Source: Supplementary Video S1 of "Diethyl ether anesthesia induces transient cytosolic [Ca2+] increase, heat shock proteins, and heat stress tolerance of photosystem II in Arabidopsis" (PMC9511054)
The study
The authors expose Arabidopsis plants to vapor of the general volatile anesthetic diethyl ether (15%) and examine gene expression, proteins, cytosolic calcium, membrane ion leakage and photosynthesis.

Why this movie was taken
To follow cytosolic calcium in whole rosettes of 6-7-week-old transgenic plants (Col-0) expressing APOAEQUORIN under the CaMV 35S promoter. The plants were sprayed with coelenterazine and kept 5 h in the dark to reconstitute aequorin, which emits light according to cytosolic calcium. A cooled CCD camera in a dark room counted photons, 5 min per acquisition; brighter green means more luminescence (the green is presumably a display colour). Single panel with several rosettes in view. The printed clock runs from -00:10 to 02:30, read as hours:minutes (10 min before to 2.5 h after), about 5 min per frame. Ether was applied at time point 1 min. No scale bar. A companion movie (S2) shows plants without coelenterazine.

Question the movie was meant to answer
Does the luminescence of the rosettes change after diethyl ether is applied, and if so when, where and for how long?

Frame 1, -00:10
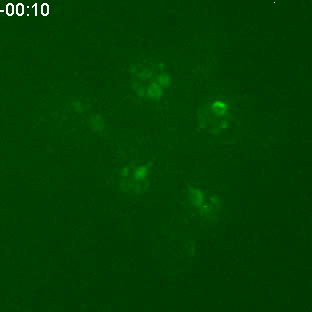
These Arabidopsis leaf cells normally keep cytosolic calcium near 100 nM, while the cell wall and vacuole hold far more. Pumps and exchangers in the plasma membrane, tonoplast and ER maintain that gradient, so opening a channel, or making a membrane leaky, lets calcium rush into the cytosol, where calmodulins and calcium-dependent kinases read it as a signal. Aequorin, made throughout the plant from the 35S promoter and charged with coelenterazine, emits a photon when it binds calcium. Its output rises with calcium, and each molecule is spent once it fires, so brightness depends on both calcium and remaining charged reporter. Diethyl ether, which partitions into membranes, will test whether an anesthetic disturbs this balance.

Ten minutes before ether, the plant appears to be at rest. What glows is probably one rosette: four rounded leaf blades and a fainter outlying blade sit around an almost dark crown, and one blade's petiole points at it. Each blade glows in patches. These probably mark where the coelenterazine spray settled and charged most aequorin, although local calcium would look the same. One blade has its brightest light along the margin of its largest patch, perhaps cells disturbed by handling. Some light may also come from coelenterazine oxidizing without aequorin, so this frame is a baseline, not a calcium map.

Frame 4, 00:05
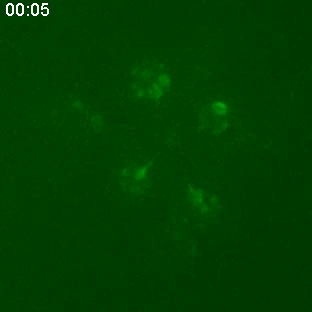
The leaf blades have not yet mounted a clear calcium response to ether: at the acquisition stamped 00:05, about four minutes after application if the stamp marks the end of the count, most patches keep their pre-ether aequorin light. Each count pools five minutes, so a brief spike could be diluted, but a large, sustained calcium influx across the plant should show.

The one clear change began before ether. The bright leaf margin lost its extra light by 00:00, and the patch it borders brightens again by about a third at 00:05. Pumps were probably clearing a local calcium rise, perhaps caused by handling, although depletion of charged aequorin in those cells would also dim it. Elsewhere the same patches remain brightest, which favors lasting differences in reporter loading over passing calcium signals.

At 00:05 the clearest petiole, which runs from one blade toward the center of the rosette, also glows more than in the three earlier counts, and the crown becomes faintly visible. Petiole and crown cells could be the first to respond to ether, but gains this small in a single count do not establish it.

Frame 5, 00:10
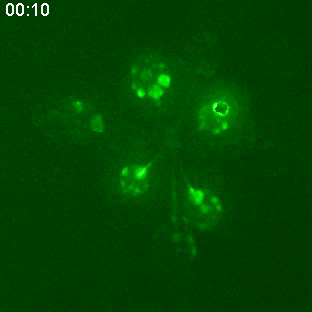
Ether has now probably triggered a rise in cytosolic calcium throughout the rosette: between 00:05 and 00:10, aequorin light climbs about three- to fivefold in the measurable patches of every leaf blade. The blades brighten within the same interval, as expected if vapor reaches each leaf directly, although five-minute counts would miss a fast wave through the crown. The delay probably reflects ether building up in the tissue. Calcium could enter through channels or membranes made leaky by ether, from the wall or internal stores, faster than pumps remove it.

Bright and dim patches rise by similar factors and keep much of their resting pattern, so uneven reporter loading probably still shapes it. The dark, jagged center of the brightest patch, ringed by intense light, is probably detector or display overflow, not calcium falling there.

Petioles now stand out as streaks that converge on a faintly glowing crown, and a dim leaf appears at the end of one of them, so stalks and center respond as well as blades. The companion plant without coelenterazine shows no such rise, so the plant's own luminescence does not explain it. Ether-enhanced coelenterazine oxidation still could contribute.

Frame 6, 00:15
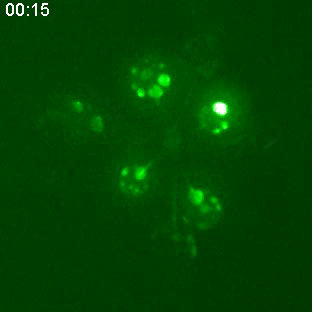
Most of the plant holds its calcium response without building it, but the strongest-responding leaf is still rising. Its two smaller patches gain roughly a third to a half more aequorin light between 00:10 and 00:15, while patches on the other blades stay level or lose up to about 15%, and the petioles lose more. Influx or leakage through ether-disturbed membranes therefore probably continues, nearly matched by pumps and exchangers in most blades, while this leaf peaks one acquisition later. Ether may have reached it more slowly, or its cells may have let in more calcium.

Its largest patch is now uniformly saturated where the center looked dark, which supports overflow at 00:10. The glow it scatters onto its surroundings is about the same in both counts, so its output probably stayed near its peak.

Touch or cold shock usually gives calcium spikes far shorter than this, so light spread over two acquisitions suggests a longer disturbance, or cells responding at different times. Spent aequorin is another explanation for the early fading in petioles and elsewhere; the frames cannot separate this from calcium removal.

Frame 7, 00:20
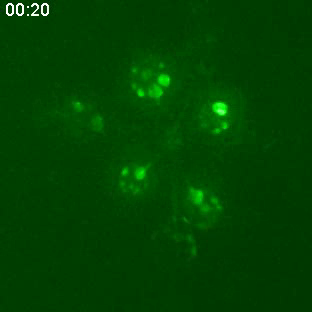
The calcium response is now waning everywhere, most steeply in the leaf that responded most. Its largest patch falls mostly out of saturation within one five-minute acquisition, with the glow it scatters cut by more than half, and its two smaller, unsaturated patches lose over a third of their aequorin light. Patches on the other blades, including the outlying one, lose only about a tenth to a fifth.

If tissues differed only in reporter loading, they should lose similar fractions of their light. Three patches on one blade fading together, faster than patches on its neighbors, points to something shared by that leaf: it probably reached higher calcium, and so either spent its aequorin faster or is now pumping calcium out faster. Saturation hides the main patch's true peak, so its size remains unknown.

Light persists well above the pre-ether level in every blade, so calcium probably remains elevated there, as expected if ether keeps membranes disturbed. Ether is reported to inhibit aequorin itself (PMC10975207), so part of the fading could be a weakened reporter rather than falling calcium, though that alone would not single out one leaf.

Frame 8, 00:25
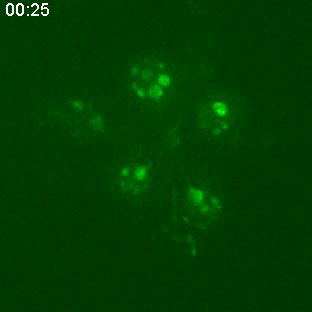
The calcium response keeps decaying, still unevenly between leaves. All three main patches of the strongest-responding leaf again lose the most light, the largest about a third and the smaller two nearly half, while patches on the other blades, including the outlying one, lose about a tenth to a quarter. The faster decline therefore belongs to that leaf as a whole. Less scattered light from its largest patch can explain only a little of it.

Within that largest patch, light now persists along the outer rim and most strongly on the side facing the rest of the blade, with a dimmer middle. Without much saturation, this probably reflects real differences among cells in calcium, ether exposure or remaining aequorin.

Ca²⁺-ATPases and Ca²⁺/H⁺ exchangers may be restoring the gradient, but constant high calcium would also make the light decay as it consumes a fixed share of the remaining aequorin each minute. Dimming therefore does not prove recovery. The slower decline in the other leaves still fits continuing calcium entry rather than one brief spike.

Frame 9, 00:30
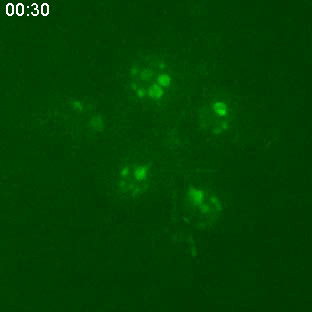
The calcium response keeps fading in every leaf, and the largest patch of the strongest responder shows the clearest differences among its own cells. It loses about another quarter of its light, but the side facing the rest of the blade stays brightest and the far rim holds on around a dimmer middle, as at 00:25. That repetition makes noise an unlikely cause. The middle cells may have responded hardest and spent more of their aequorin, or cleared calcium sooner, while those facing the blade probably responded later or still have calcium leaking in.

Large patches on the other blades lose only about a tenth to a sixth, and their order of brightness holds. The smaller patches, the outlying leaf and the petioles sink closer to a slightly raised background, so some of their apparent loss is reduced contrast. About half an hour after ether, no leaf shows a clear second rise, which suggests one prolonged disturbance running down rather than repeated calcium waves, although five-minute counts would blur brief ones.

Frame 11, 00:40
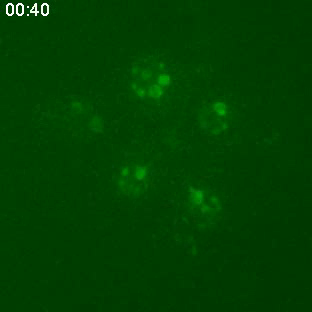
The calcium response keeps running down without a second rise. The largest patch of the strongest responder has lost over a third of its light in ten minutes, against about a fifth to under a third for large patches on the other blades, and on average it no longer outshines the best of them. This convergence is expected if its cells began with higher calcium and spent their aequorin faster, but also if pumps are bringing all leaves toward a similar, lower calcium level. Its side facing the rest of the blade still outlasts its middle.

Patches on the other blades show no such inner pattern: their middles and edges fade together. The split within the strongest patch is therefore probably peculiar to those hard-hit cells, not a general difference between leaf interior and margin. Blades on one plant fading at different rates suggest that each leaf's own calcium handling, ether exposure or reporter supply sets the decline.

The outlying leaf's outer patch has faded to the level of its inner one, and the petioles are nearly lost.

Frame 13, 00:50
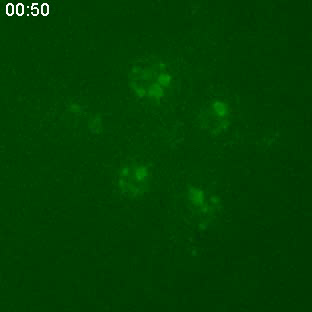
The calcium response is entering a slow tail: over these ten minutes most large patches lose only about 13-27% of their light, far less abruptly than the strongest responder did around 00:20, and no leaf clearly rises again. This is expected if calcium has settled to a lower level, where aequorin is spent slowly. A shrinking pool of charged reporter, perhaps partly replenished by new apoaequorin binding leftover coelenterazine, would also give a tail. Discharging the remaining aequorin at the end could separate these.

Most blades are now near their own pre-ether brightness: some patches are still up to about 40% above it, others have just reached it, and the outlying leaf has already slipped a little below. A patch that has spent much of its aequorin would need more calcium than before to glow equally, so matching the starting level does not mean calcium has returned to rest. Residual calcium elevation is plausible in the brighter blades but unproven.

The strongest responder's inner differences have softened as its light falls, although the coarser image may hide fine pattern.

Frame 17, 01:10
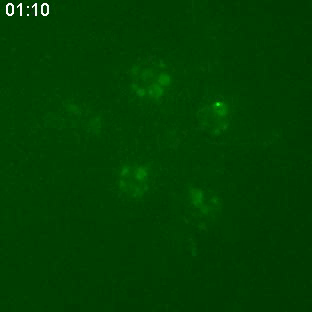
A small group of cells at the outer margin of the strongest-responding leaf has probably begun a second, local calcium rise while the rest of the plant keeps running down. A point of light appears there by 00:55, roughly doubling the margin's brightness, stays in place through four acquisitions and is strongest at 01:10, even as the patch behind it dims. It lies on the same stretch of margin that glowed before ether, so these cells may have been damaged or irritable from the start.

That persistence argues against a stray count, unlike a fainter point on another blade that shows only at 00:55. If the light is aequorin's, these cells still hold charged reporter, so depletion is not complete everywhere. One guess is that prolonged ether is breaking membranes there, letting wall and vacuolar calcium flood in; a hydathode or small wound could make the margin vulnerable. Local coelenterazine oxidation would look similar, and even the companion plant without coelenterazine has a lasting bright point at a leaf tip. No spread into neighboring tissue is visible, so it does not look like a propagating wave. Elsewhere, leaves fade slowly, continuing the tail.

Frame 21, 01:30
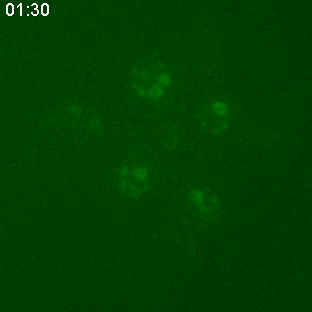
The small group of cells at the leaf margin has ended its local calcium rise, and the tissue around it did not follow. Their light halves between 01:10 and 01:15, and by 01:20-01:25 the spot has largely merged into the rim. The patch then glows fairly evenly, with a slightly dimmer middle and no spreading front, so the disturbance stayed local.

Either pumps cleared the calcium or the cells spent their reporter. My guess that membranes were breaking predicts a burst that exhausts aequorin and leaves a dark patch. None is evident at 01:30, which modestly weakens that idea, although neighboring light could fill so small a gap. A brief burst of coelenterazine oxidation also remains possible.

Elsewhere most large patches lose under a tenth of their light over these twenty minutes, and several now glow a fifth or more below their pre-ether level. Cells at resting calcium with a full reporter should not fall below that level, so the leaves have probably spent some of their aequorin, or ether is weakening it. The steady light therefore does not show that calcium entry and removal have balanced.

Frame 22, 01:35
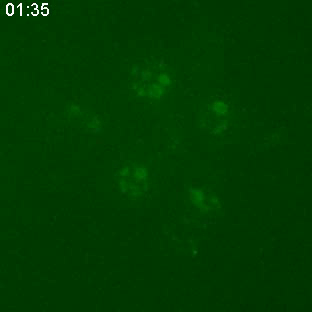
The plant shows no new general calcium response. Most large patches keep nearly the same aequorin light and order of brightness, as expected if a partly spent reporter is being consumed slowly at low calcium, or if a calcium-independent glow dominates.

One small exception is a compact point of light near the far end of the dim leaf that hangs beyond one blade on its own straight petiole, where the tissue glowed only diffusely at 01:30. The point is about three times brighter than that tissue was. Its position on existing tissue suggests a few cells there may have raised their calcium, perhaps as ether-stressed membranes fail locally, much as I guessed for the earlier leaf-margin spot. One acquisition cannot exclude a stray detector count or local coelenterazine oxidation, so persistence is the test. The larger blade beside it does not brighten.

The dimmer patch middle I noted at 01:30 has evened out within five minutes, so it was probably count noise or image compression rather than spent reporter.

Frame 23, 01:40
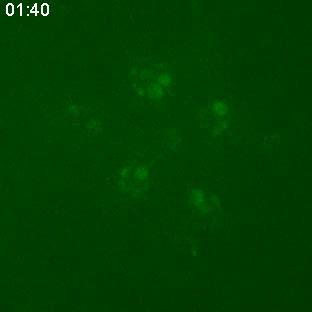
The few cells near the tip of the dim leaf were probably the source of the light seen at 01:35, and their activity is already fading. A dimmer point, with about two thirds of the light, remains at the same place in this separate five-minute count, so it passes the persistence test I set and a single stray count becomes less likely, although video compression can carry a trace forward. If the light is aequorin's, calcium rose briefly there and was then pumped out, or the cells spent their small stock of charged reporter. The spot weakened sooner than the earlier leaf-margin one, which lasted four acquisitions. Again, neither the rest of that leaf nor the larger blade beside it brightens, so the disturbance seems confined to those cells.

Elsewhere the large patches hold their light and their order of brightness, so the slow tail continues. Small patches look fainter mainly against a slightly higher background, which is not evidence of calcium falling.

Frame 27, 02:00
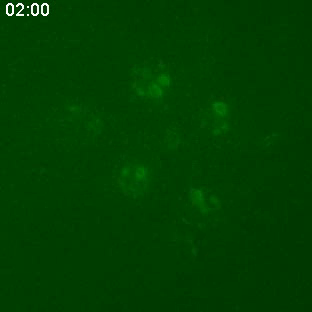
The plant remains in the slow tail: over these twenty minutes the large patches lose little aequorin light and keep their order of brightness, and no blade starts a new rise. Most still glow below their pre-ether level, so a partly spent or ether-weakened reporter probably shapes this plateau as much as calcium does. The cells near the tip of the dim leaf have ended their activity: their point is still visible at 01:45, then sinks to about the level of that leaf by 01:50 without spreading.

The crown is a possible exception to the decline. It stays slightly brighter than it was between 00:50 and 01:30, while the blades have dimmed. Young tissue there may respond late, keep more charged aequorin or oxidize more coelenterazine, but the gain is close to noise.

At 02:00 the largest patches on two blades, including the strongest responder, glow a little more along the rim than in the middle. Interior cells may have spent more reporter, or spray may have collected at patch edges. The patches on the blade next to the strongest responder show no such rim, and compression may exaggerate so small a difference.

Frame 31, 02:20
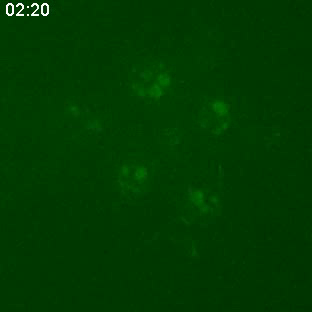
The leaves stay in their slow tail with no sign of renewed calcium entry. Over these twenty minutes the large patches keep nearly the same aequorin light and order of brightness, and no blade starts a new general rise. Leaf cells that still glow this steadily either spend their remaining reporter very slowly or emit partly through calcium-independent coelenterazine oxidation.

The rims I noted at 02:00 did not last: by 02:10 the patch middles glow about as strongly as their margins. Spent aequorin should not refill that quickly, so count noise or compression is the likelier cause than interior cells exhausting their reporter first.

At 02:20 a faint, narrow streak appears between the blade beside the dim leaf and the strongest-responding leaf. It points along neither leaf's stalk toward the crown and shows in only one acquisition, so it is hard to read as a petiole whose cells raised calcium. The dim leaf on the other side of that blade persists without any spread.

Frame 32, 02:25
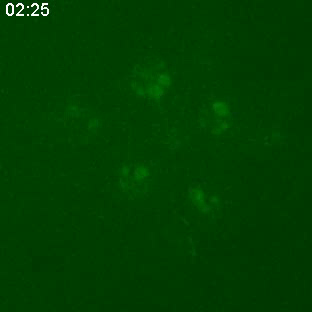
The plant did not visibly change its calcium state in these five minutes. The large patches keep nearly the same aequorin light and order of brightness, so nearly two and a half hours after ether the cells are neither starting a new calcium rise nor abruptly losing their remaining signal.

The faint streak between two blades is gone, so it fails the persistence test. It was more likely count noise than cells raising calcium, although one brief burst cannot be excluded. The dim leaf beyond the neighboring blade remains, as expected of real tissue, and the outlying leaf's two patches are unchanged within the flicker between acquisitions.

What sustains this glow stays open. The companion plant without coelenterazine glows faintly all over and only fades through its recording, with no rise after ether, so the plant's own luminescence cannot account for the earlier response. Only coelenterazine-treated plants lacking aequorin would isolate calcium-independent oxidation.

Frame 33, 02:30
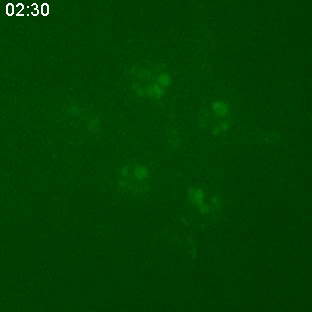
The plant ends the recording without a visible change in calcium state: the large patches keep their aequorin light and order of brightness from 02:25 to 02:30, at roughly half to just under their pre-ether brightness depending on the leaf.

Over the whole movie, the leaves of this rosette answered ether with one broad rise that appeared between 00:05 and 00:10, stayed high to 00:15, when the strongest-responding leaf was still climbing, then ran down quickly in that leaf and slowly elsewhere. Only small, local bursts followed, and none spread. This fits ether disturbing membranes or channels throughout the leaves better than a signal traveling from one site, although five-minute counts could hide a fast wave. Ether is known to block leaf-to-leaf calcium signals in Arabidopsis (PMC10975207), which also favors each leaf responding to the vapor directly.

A final level below the starting one most simply means that charged aequorin was spent or inhibited. Slow reporter consumption and calcium-independent coelenterazine oxidation would both give the same steady glow, so the movie cannot show whether calcium returned to rest.

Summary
Arabidopsis leaf cells keep cytosolic calcium low by pumping it into the wall, vacuole and ER, so opened channels or leaky membranes let it flood back. Aequorin reports this as light but is consumed as it fires. The view shows one rosette: leaf blades, patchily lit, around a faint crown to which the petioles converge. Before ether (-00:10 to 00:00) the blades glowed weakly and one leaf's margin was bright, then dimmed. At 00:05 there was no clear response, only a hint in one patch, a petiole and the crown. Between 00:05 and 00:10 light rose about three- to fivefold in measurable patches of every blade. Most blades held or slipped slightly at 00:15, while the strongest-responding leaf was still rising. From 00:20 that leaf fell steeply and the others slowly. By about 00:50 most were near their pre-ether brightness, and a slow tail carried them below it by 02:30. Small local bursts interrupted the tail, at the strongest leaf's margin (00:55-01:10) and near the tip of a dim leaf (01:35-01:45). Ether probably disturbed membranes or channels throughout the leaves, and cells then removed calcium, exhausted charged reporter, or both.

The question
Yes: luminescence rises after ether. The rise appears between 00:05 and 00:10, is high at 00:10-00:15, is still clear at 00:20, and fades to near the starting level by about 00:50. It occurs in every visible blade, and in petioles and crown, most strongly in one leaf, with no visible spread from a single site. The movie answers when and where to within five minutes, but how long calcium stayed high only partly: by 02:30 the patches glow at roughly half to just under their -00:10 level, so reporter was probably spent or inhibited. Ether is reported to inhibit aequorin (PMC10975207). The companion plant without coelenterazine shows no rise, which rules against the plant's own luminescence as the source. It does not exclude coelenterazine oxidation: coelenterazine glows with superoxide (PMC4709142), and a much lower ether dose caused a superoxide burst, seen at 30 min, in Arabidopsis leaves (PMC5430555). Without an ether-free control or a final aequorin discharge, the movie cannot establish causation, calcium concentration or recovery.

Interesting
The strongest responder was the leaf with the bright margin before ether, and its late burst came from that same stretch of margin. Handling or injury may have primed those cells. The coincidence of place is clear, but it is one leaf, so my confidence in priming is low. Touching or wounding chosen leaves before ether, then discharging all aequorin to normalize, would test it.

All of that leaf's main patches faded faster than patches on other blades, and its measurable smaller ones peaked one acquisition later. Patchy spray loading cannot explain a difference shared across a blade, so calcium or ether uptake probably differed leaf by leaf, with moderate confidence. Faster counting across ether doses, with calcium-channel blockers or chelators and parallel ion-leakage measurements, would separate entry routes.

Two small groups of cells flared late without recruiting neighbors. Local membrane failure, perhaps at a hydathode or wound, is possible. The leaf-margin burst is convincing as light; its calcium origin is uncertain, and the burst near the dim leaf's tip is weaker. Imaging a ratiometric calcium sensor with a cell-death dye, plus aequorin-free plants given coelenterazine, would test this.

